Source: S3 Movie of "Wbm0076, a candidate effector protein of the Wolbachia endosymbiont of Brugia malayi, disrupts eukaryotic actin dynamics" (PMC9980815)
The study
The authors use budding yeast (Saccharomyces cerevisiae) as a stand-in eukaryotic cell to study Wbm0076, a candidate secreted protein of the Wolbachia bacteria living in the parasitic worm Brugia malayi. They ask how it affects actin and endocytosis.

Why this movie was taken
It is one of four movies comparing yeast with an empty vector or a wBm0076 plasmid, each with or without the inducer β-estradiol. Here the cells carry the inducible wBm0076 plasmid but received no β-estradiol. Green is Sla1-GFP, a late endocytic coat protein; red is Abp1-mCherry, which binds actin filaments and marks cortical actin patches; overlap looks yellow. Single-panel, two-colour TIRF microscopy, which shows only fluorescence near the coverslip, so signal fades when a labelled structure moves into the cytoplasm. The printed clock (min:s) runs from 00:00 to 05:53 over 354 frames, about 1 s per frame; the caption says 3 frames/s. A scale bar is drawn, but its length is not stated for the movie.

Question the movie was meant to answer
Without inducer, how do the Sla1 and Abp1 signals behave over time, and how do they relate to each other in place and timing?

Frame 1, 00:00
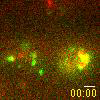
These yeast cells are taking up membrane by endocytosis, and their cortical sites have been caught at different stages. In yeast generally, early adaptors and clathrin mark a site first. Sla1 then joins the late coat and helps restrain Las17, the yeast WASP, until Arp2/3 builds a branched actin network. Abp1 binds that network as actin drives the membrane inward against turgor; after scission, coat and actin come apart. Sla1 typically lasts a few tens of seconds and Abp1 about 10 to 15, so each site should show Sla1 first, brief overlap, then loss of both as the vesicle leaves the TIRF field.

Here several separate Sla1 patches carry little Abp1, as expected of coats still waiting for actin, while the patch farthest from the large cluster has slightly more overlap. A diffuse Abp1 signal nearby and another at the field's edge lack clear Sla1, perhaps late actin patches, though one frame cannot give their history. The large cluster holds both proteins intensely; it is probably crowded sites in a bud or other polarized region, but a persistent aggregate is possible, and saturation hides the order within it.

Without β-estradiol, little wBm0076 should be made, so this movie tests whether coat and actin turn over normally at baseline.

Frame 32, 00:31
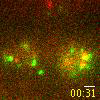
The crowded cluster is remodelling while the isolated coats mostly wait. Its merged Sla1-Abp1 mass shrinks and resolves into two mixed foci, with Sla1-rich spots emerging along the outer flank from about 00:21. This favours several sites at different stages over one inert aggregate: some coats have probably lost actin and left the TIRF field while younger coats assemble beside them, though bleaching could contribute to the dimming.

Three separate Sla1 patches hold their positions for 31 s without an obvious Abp1 burst, fitting long-lived coats still awaiting Arp2/3 activation, or replacement at the same spot. The patch farthest from the cluster loses its slight Abp1 overlap, and the weak Sla1 partner of the middle patch fades. Abp1 between them dims near 00:16, then appears beside the far patch by 00:21; this could be a new actin patch or a moving one.

The Abp1 signal at the field's edge persists too long for one typical late patch, so my earlier reading is weakened; several overlapping patches are possible.

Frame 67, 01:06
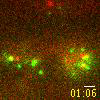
One Sla1 coat now appears to be recruiting actin. The patch farthest from the cluster keeps its Sla1 while gaining overlapping Abp1 from about 00:54, and it is still mixed at 01:06, the coat-then-actin order expected once Las17 activates Arp2/3. Its Sla1 has not gone, so internalization is not yet shown. The Abp1 beside it weakens but lingers, and may be a separate patch or the source of some overlap. Between the far and middle patches, a faint Sla1 spot strengthens from about 00:35, probably a coat assembling.

The middle patch and the one nearest the cluster remain Sla1-rich for over a minute, long for one typical coat. Wild-type Sla1 lasts about 24 s in other work [PMC5559269], and in vector-control cells filmed with the same clock most Sla1 patches last roughly 30-45 s. These two may be slow, stalled or repeatedly replaced sites.

The cluster keeps two mixed foci, with Abp1 mostly inward and Sla1 on the outer flank. Clear dispersal has not followed, so my earlier evidence for turnover there is weaker.

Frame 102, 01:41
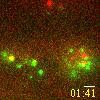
The far patch has fully engaged actin but still has not internalized. Its Abp1 overlap strengthens and stays through 01:41 with Sla1 still present and no displacement. The overlap since about 00:54 has lasted some 47 s, long for one actin burst: Abp1-RFP patches last about 18 s in other work [PMC4114835] and typically 20-30 s in the vector-control cells on the same clock. Either this site's actin phase is slow or successive bursts overlap. The separate Abp1 beside it is gone by 01:12, so that was probably a finishing actin patch.

In the cluster, the upper mixed focus loses much of its Sla1 and is Abp1-dominated by about 01:35, consistent with coat loss before actin disassembly, though neighbouring sites could blur the order. The lower focus stays mixed, with Sla1 still on its outer flank. This uneven change again favours several sites over one inert aggregate.

New coats are probably assembling: Sla1 strengthens just outside the far patch and along the cluster's lower margin, and from about 01:10 a small Abp1-free coat appears off the row of sites, beside the one nearest the cluster. The middle patch and the one nearest the cluster still wait without an Abp1 burst.

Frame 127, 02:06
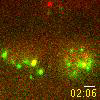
The far patch finishes its cycle and the middle patch starts actin assembly, so coat-then-actin order now appears at two isolated sites. The far patch stays mixed until 02:02, becoming smaller and more Abp1-weighted from about 01:54, then loses most of both proteins by 02:06, about 66 s after its Abp1 rose. That abrupt joint loss fits a vesicle being pulled inward out of the TIRF field, although disassembly in place would look similar.

The middle coat, Sla1-rich since the start, gains Abp1 from about 01:54 and is strongly mixed by 02:06. It was therefore probably waiting rather than permanently stalled. Its wait of nearly two minutes and the far patch's 66 s actin phase are both well beyond what vector-control cells show on the same clock, so these sites are either turning over slowly or hiding several events under one spot.

Sla1 persists outside the vanished patch and strengthens beside the middle one, probably as younger coats. In the cluster, the upper Abp1 focus dims, while the lower mixed focus persists.

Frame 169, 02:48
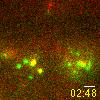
The site nearest the cluster, Sla1-rich since the start, now engages actin, giving another isolated coat with the Sla1-then-Abp1 order. Its Abp1 rises from about 02:05 and overlaps strongly by 02:16, while Sla1 remains and brightens and the patch stays nearly in place. This argues against permanent stalling: Las17 was probably still restrained, or the coat was replaced at that spot. The middle site holds both proteins without internalizing, some 50 s after its Abp1 appeared.

The far patch was not quite finished: both proteins return weakly at its position from about 02:07 to 02:15 before disappearing, perhaps the same structure moving in and out of the TIRF field or a short second event. The outermost coat beyond it gains a modest Abp1 overlap from about 02:07, then loses most of its Sla1 between about 02:35 and 02:48, leaving a broad, mixed haze. The order fits actin onset followed by coat loss, but the spreading Abp1 could come from neighbouring or deeper patches.

Two Sla1 spots just outward of the middle site persist with little Abp1, probably waiting coats. The cluster's upper Abp1 fades after about 02:13, whereas its lower focus stays mixed, with Abp1 inward and Sla1 flanking it.

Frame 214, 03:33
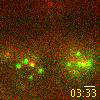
The site nearest the cluster completes its actin phase but keeps part of its coat. Its Abp1 falls by half at about 03:00, some 54 s after it rose. Sla1 falls with it, but only to about half its peak by 03:10, then recovers without obvious Abp1 to nearly its pre-actin level by 03:33, slightly to one side of its original position. This could be one coat leaving while an adjacent one remains and grows, reuse of the same cortex, or incomplete coat loss. The first would also explain why Sla1 can seem to persist at one spot.

The middle site declines more slowly, with Sla1 shrinking before Abp1 dips at about 03:26. Abp1 then recovers beside a small Sla1 remnant, and both now sit slightly to one side of the earlier patch, which suggests a second, overlapping event. Abp1 shows the same small one-sided offset from Sla1 at most isolated sites, so channel misalignment probably explains it there. It is too small to explain the widely separated Sla1 spots on the cluster's flank.

The two Sla1 coats beyond the middle site still wait without Abp1, while another coat strengthens at the cluster's upper margin.

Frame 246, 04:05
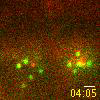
The middle site loses its coat while its actin signal persists. Its small Sla1 remnant fades to almost nothing between about 03:49 and 04:00, while Abp1 dims to about half but is still distinct at 04:05. Coat loss before actin loss is the expected order, but Abp1 has now been here for more than two minutes, far too long for one burst. With the slight change in position, overlapping events are likely. The edge Abp1 patch, fading gradually for over a minute, is nearly gone by 03:49, consistent with actin disassembly or departure from the TIRF field.

Of the two waiting coats, the outermost begins a weak but sustained Abp1 overlap at about 04:00, probably the start of Arp2/3 activation. Its neighbour and the site nearest the cluster still have Sla1 with little Abp1. A new coat assembles far off the row of sites from about 03:45.

The cluster resolves into a central mixed focus ringed by separate Sla1 spots, strengthening the case for crowded, individually timed sites. A central Abp1 focus grows from about 03:44, just beside the older one, while adjoining Sla1 persists, probably as new actin assembly at a second site.

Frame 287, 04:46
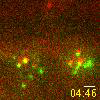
Another waiting coat commits to actin assembly. The site next to the outermost coat, Sla1-rich and nearly Abp1-free until 04:12, gains overlapping Abp1 by 04:19 and is strongly mixed by 04:46. Sla1 remains, so Arp2/3 has probably been activated without internalization yet; its overlap spans about 27 s so far. The outermost coat keeps its weaker Abp1 overlap throughout, with its Sla1 only beginning to decline.

Abp1 strengthens again at the middle site from about 04:12 with little Sla1, then fades by 04:46, probably late actin from a second event and the end of activity there. The site nearest the cluster still waits. Beside it, the small off-row Sla1 spot fades from about 04:32 without obvious Abp1. It had lasted more than three minutes, so it is possibly an abandoned coat, though a slow focus change could do this. The new coat farther off the row brightens over the same time, which argues against general bleaching.

In the cluster, the coat at the upper margin gains Abp1 at about 04:12. Sla1 expands on the outer flank, probably as new coats, while the opposite flank shifts from Sla1 toward Abp1, again suggesting individually timed sites.

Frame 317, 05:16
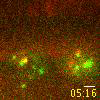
The cluster's central site ends its actin phase while the coats around it remain. Its mixed focus holds strong Abp1 until 04:56, fades sharply by 05:01 and is gone by 05:06, taking its Sla1 with it, fitting internalization or actin disassembly. This Abp1 had been growing since about 03:44, roughly 75 s, so more than one event may have contributed. The outer-flank Sla1 mass grows brighter and more compact without a clear Abp1 burst, probably several coats gathering before actin. These opposite changes in neighbours argue against general bleaching or focus drift.

The site beside the outermost coat stays mixed throughout, and its actin overlap now spans about 57 s without internalization. The outermost coat itself, still carrying some Abp1, slides about one patch width toward it from roughly 04:50 and almost touches it by 05:16. Because it moves in small steps with its Abp1, it is probably the same site displaced along the cortex, not a new coat. Beyond its old position, a fresh Sla1 coat strengthens with little Abp1. The site nearest the cluster still waits, while the fading Sla1 spot beside it is almost gone, again without a visible actin burst. The upper-margin coat remains mixed.

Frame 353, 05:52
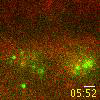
The last two actin-bearing isolated sites finish. The coat that had moved against its neighbour loses most of its signal by about 05:30, roughly 90 s after its weak Abp1 began. The neighbour, mixed since 04:19, thins its Sla1 gradually by about a third while Abp1 holds steady, so actin dominates by 05:40-05:46. Both proteins then drop together and are nearly gone by 05:52, fitting vesicle departure or in-place disassembly. Its overlap lasted about 90 s, so overlapping events remain possible. At the cluster's upper margin, Sla1 likewise weakens first, leaving mainly Abp1 at 05:28 that is almost gone by 05:34, about 80 s after it rose.

The cluster's outer-flank Sla1 mass and the compact coat beside it persist without an obvious Abp1 burst, as does the site nearest the cluster. The young coat beyond the completed pair and the one far off the row keep or gain Sla1 without clear Abp1, probably still maturing.

Without inducer, the resolvable sites thus repeatedly show Sla1 first, Abp1 overlapping it, then loss of both, unsynchronised between neighbours. Their actin phases, about 55-90 s, are longer than most in vector-control cells on the same clock, and this movie cannot say why.

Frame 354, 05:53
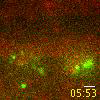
The endocytic sites do not visibly change stage in this last second. That is expected when coat maturation and actin assembly each take many seconds. The cluster's outer-flank Sla1 mass and the isolated coats still carry little distinct Abp1, so the movie ends with these coats probably still waiting for Arp2/3 activation. The compact coat beside the mass looks slightly more mixed with Abp1, but the difference is within frame-to-frame flicker and cannot be called actin onset.

At the site that has just finished, only diffuse, Abp1-weighted signal remains and no compact patch returns. This agrees with its actin phase having ended, though one more frame adds little. The site nearest the cluster keeps weak Sla1, its fate unresolved. The baseline picture therefore stands: Sla1 arrives before Abp1, and neighbouring sites run on independent schedules.

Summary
Endocytic sites in these yeast assemble a Sla1 coat, wait, build an Abp1-bound actin network, then lose most of both proteins. In yeast generally, the wait reflects restrained Las17, and Arp2/3-driven actin then pulls the membrane inward. At 00:00 isolated coats carry little Abp1, while a large cluster, probably a bud or polarized cortex, holds both. The far patch gains Abp1 from about 00:54 and drops out at 02:03–02:06, with a weak return until 02:15. The middle coat engages actin from about 01:54, and Abp1 lingers or recurs there until about 04:46. The site nearest the cluster gains Abp1 from 02:05 and loses it by about 03:00, but keeps about half of its Sla1. A later coat mixes from 04:19 and finishes by 05:52; its outer neighbour, weakly mixed from about 04:00, slides against it and is lost by about 05:30. The cluster resolves into separately timed sites, and its central focus ends by 05:06. Several coats, including its outer-flank Sla1 mass, still wait at 05:53. Internalization itself was not seen; signal loss is consistent with it.

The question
Partly answered. Without inducer, Sla1 and Abp1 form dynamic patches that overlap in place, and at isolated sites Sla1 precedes Abp1, by up to two minutes. The far patch (Sla1-rich at 00:00, mixed at 01:41, mostly gone by 02:06) shows the full sequence best. Sla1 clearly fades before Abp1 at the middle site (03:26–04:05). At the later site (04:19–05:52) Sla1 thins while Abp1 holds, but the final loss is joint, as at the far patch. Neighbours run independently, and crowding obscures order in the cluster. Single-site actin phases span about 55–90 s by the printed clock. That clock agrees with the 352 s duration given in the companion captions; 354 frames at a true 3 frames/s would last only 118 s, so the clock is probably right, though this movie cannot prove it. Any effect of wBm0076 requires the induced movie.

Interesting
First, turnover here looks slow. In the uninduced vector movie, on the same clock, patches typically last about 30–45 s for Sla1 and 20–30 s for Abp1, near the 24 s [PMC5559269] and 18 s [PMC4114835] reported elsewhere. Here many Sla1 patches last over 100 s. Leaky wBm0076, a stressed cell, light damage, overlapping sites or a different true frame rate could explain it, although earlier work saw no change in punctate Abp1 localization with the uninduced plasmid [PMC6160203]. Confidence in the difference is moderate for these movies and low for its cause; many cells per strain, with wBm0076 protein measured, would test it.

Second, Sla1 does not always lead to visible actin. A small off-row coat appears at about 01:10, stays Abp1-poor, and fades from about 04:32 until it is gone near 05:25, while the outer-flank mass brightens and stays Abp1-poor through 05:53. These could be an abandoned coat and coats held before Las17 activation. Confidence is low to moderate; tracking many sites with Las17 and Abp1 would test both.

Third, the site nearest the cluster recovers Sla1 by 03:33 after its actin phase, slightly displaced from where it began. An adjacent coat, reuse of the same cortex or incomplete coat loss could explain it. Confidence is low, because Sla1 never fell below about half its peak; imaging Ede1 or clathrin with Sla1 would show whether early proteins remain.

